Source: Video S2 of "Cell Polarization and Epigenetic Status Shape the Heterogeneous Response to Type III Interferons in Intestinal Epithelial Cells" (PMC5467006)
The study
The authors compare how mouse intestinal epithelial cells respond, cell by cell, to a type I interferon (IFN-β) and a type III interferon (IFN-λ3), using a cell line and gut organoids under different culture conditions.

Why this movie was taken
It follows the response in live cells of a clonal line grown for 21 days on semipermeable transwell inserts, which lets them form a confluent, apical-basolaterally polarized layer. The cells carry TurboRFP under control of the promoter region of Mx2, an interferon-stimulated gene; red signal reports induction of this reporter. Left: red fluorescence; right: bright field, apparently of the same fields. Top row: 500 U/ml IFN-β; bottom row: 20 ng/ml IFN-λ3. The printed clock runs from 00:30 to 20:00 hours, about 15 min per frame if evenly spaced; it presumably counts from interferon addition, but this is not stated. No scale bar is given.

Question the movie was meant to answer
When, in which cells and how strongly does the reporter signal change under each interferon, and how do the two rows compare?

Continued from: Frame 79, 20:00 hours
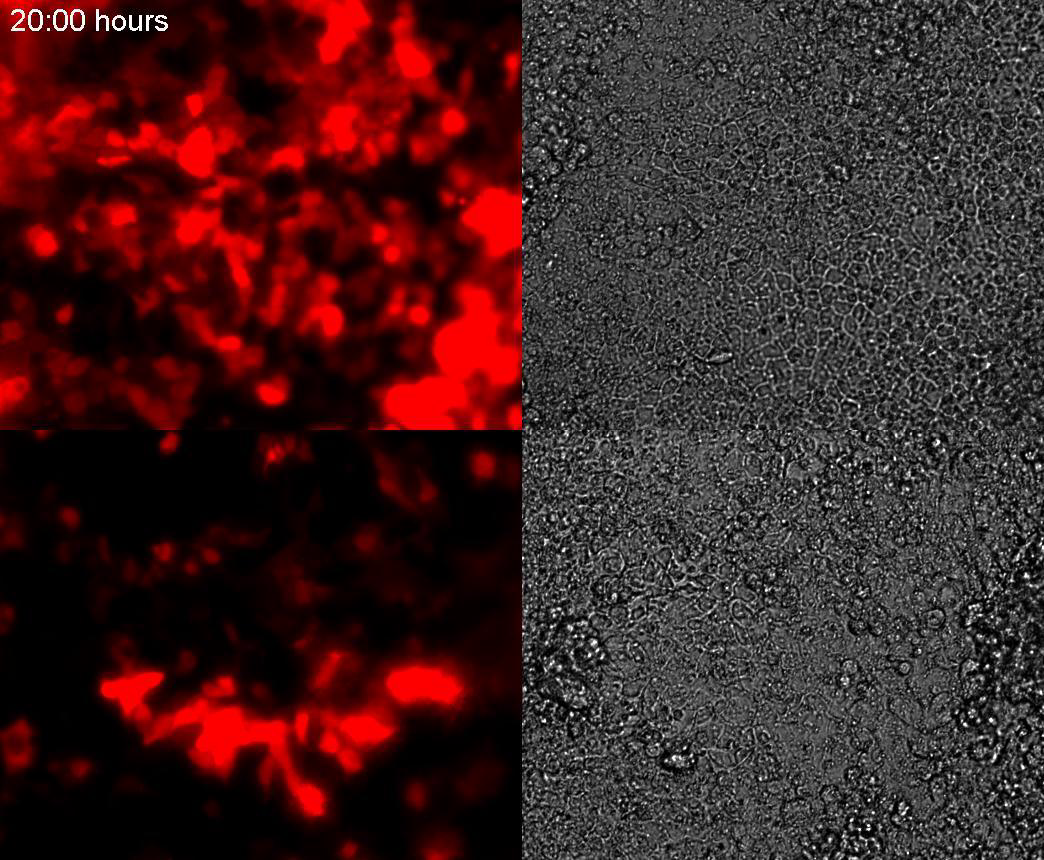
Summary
Interferon receptors signal through JAK-STAT to interferon-stimulated promoters; here, TurboRFP reports Mx2-promoter activity in two polarized epithelial layers. Both are silent at 00:30 and 03:00. The first faint responders appear between 03:30 and 04:15 under both interferons, a delay that probably includes transcription, translation and fluorophore maturation as well as signalling.

From about 06:00, IFN-β recruits scattered cells through most of its layer, and output rises, ever more slowly, to a plateau at about 19:15. IFN-λ3 recruits a more restricted set, whose strongest cells begin to saturate the display by about 10:15. Between 05:00 and 09:30 the whole IFN-λ3 field slides by about a quarter of its height, so foci at its edge become the central cluster; the rise is also present in tissue that stayed in view. In both layers, early responders generally become the brightest cells.

IFN-λ3 signal crests at about 14:15 and then falls by about a fifth by 20:00, while IFN-β gains about a fifth. Both layers remain broadly intact.

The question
The movie answers this partly. Onset is similar, within about half an hour. The rows then diverge: detectable TurboRFP covers about 24% (IFN-β) and 11% (IFN-λ3) of the field at 08:00, 75% and 42% at 12:45, and 88% and 35% at 20:00. These are areas including blur, not cell counts. The strongest cells saturate in both, so maximum outputs cannot be compared. In Video S1, the same reporter under standard culture shows IFN-β cells by about 03:00 but IFN-λ3 cells only after about 05:00, and IFN-λ3 signal still rising at 26 hours. Near-equal onset and the late IFN-λ3 decline may therefore depend on culture condition, though display scaling and dose differ. One field per condition, no untreated control and doses not shown to be equivalent prevent a general ranking or assignment of the difference to receptor type.

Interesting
1. Responders cluster although the line is clonal, especially under IFN-λ3. In human intestinal cells, interferon receptors act basolaterally and apical access is restricted [PMC10912784], so local differences in barrier or polarity could decide who responds; shared cell state is an alternative. Clustering is clear; its cause is not. Testing: compare apical with basal delivery, and map receptors and junctions.

2. IFN-λ3 signal declines after 14:15, in weak cells and in the saturated area, while IFN-β holds. IFN-λ3 signalling may be more transient, but bleaching, cell movement or shedding could contribute. Confidence is high for the decline and low for the mechanism. Testing: track cells with a constitutive nuclear marker and a destabilized reporter, and measure Mx2 transcripts over time.

3. Dense clumps of rounded cells grow at the margins of the IFN-λ3 field from about 12:45, largely where TurboRFP is low. Stressed or shedding cells may respond poorly, or cells there may be out of focus or piled up. Confidence is low. Testing: image death and junction markers with the reporter in confocal stacks, including untreated layers.

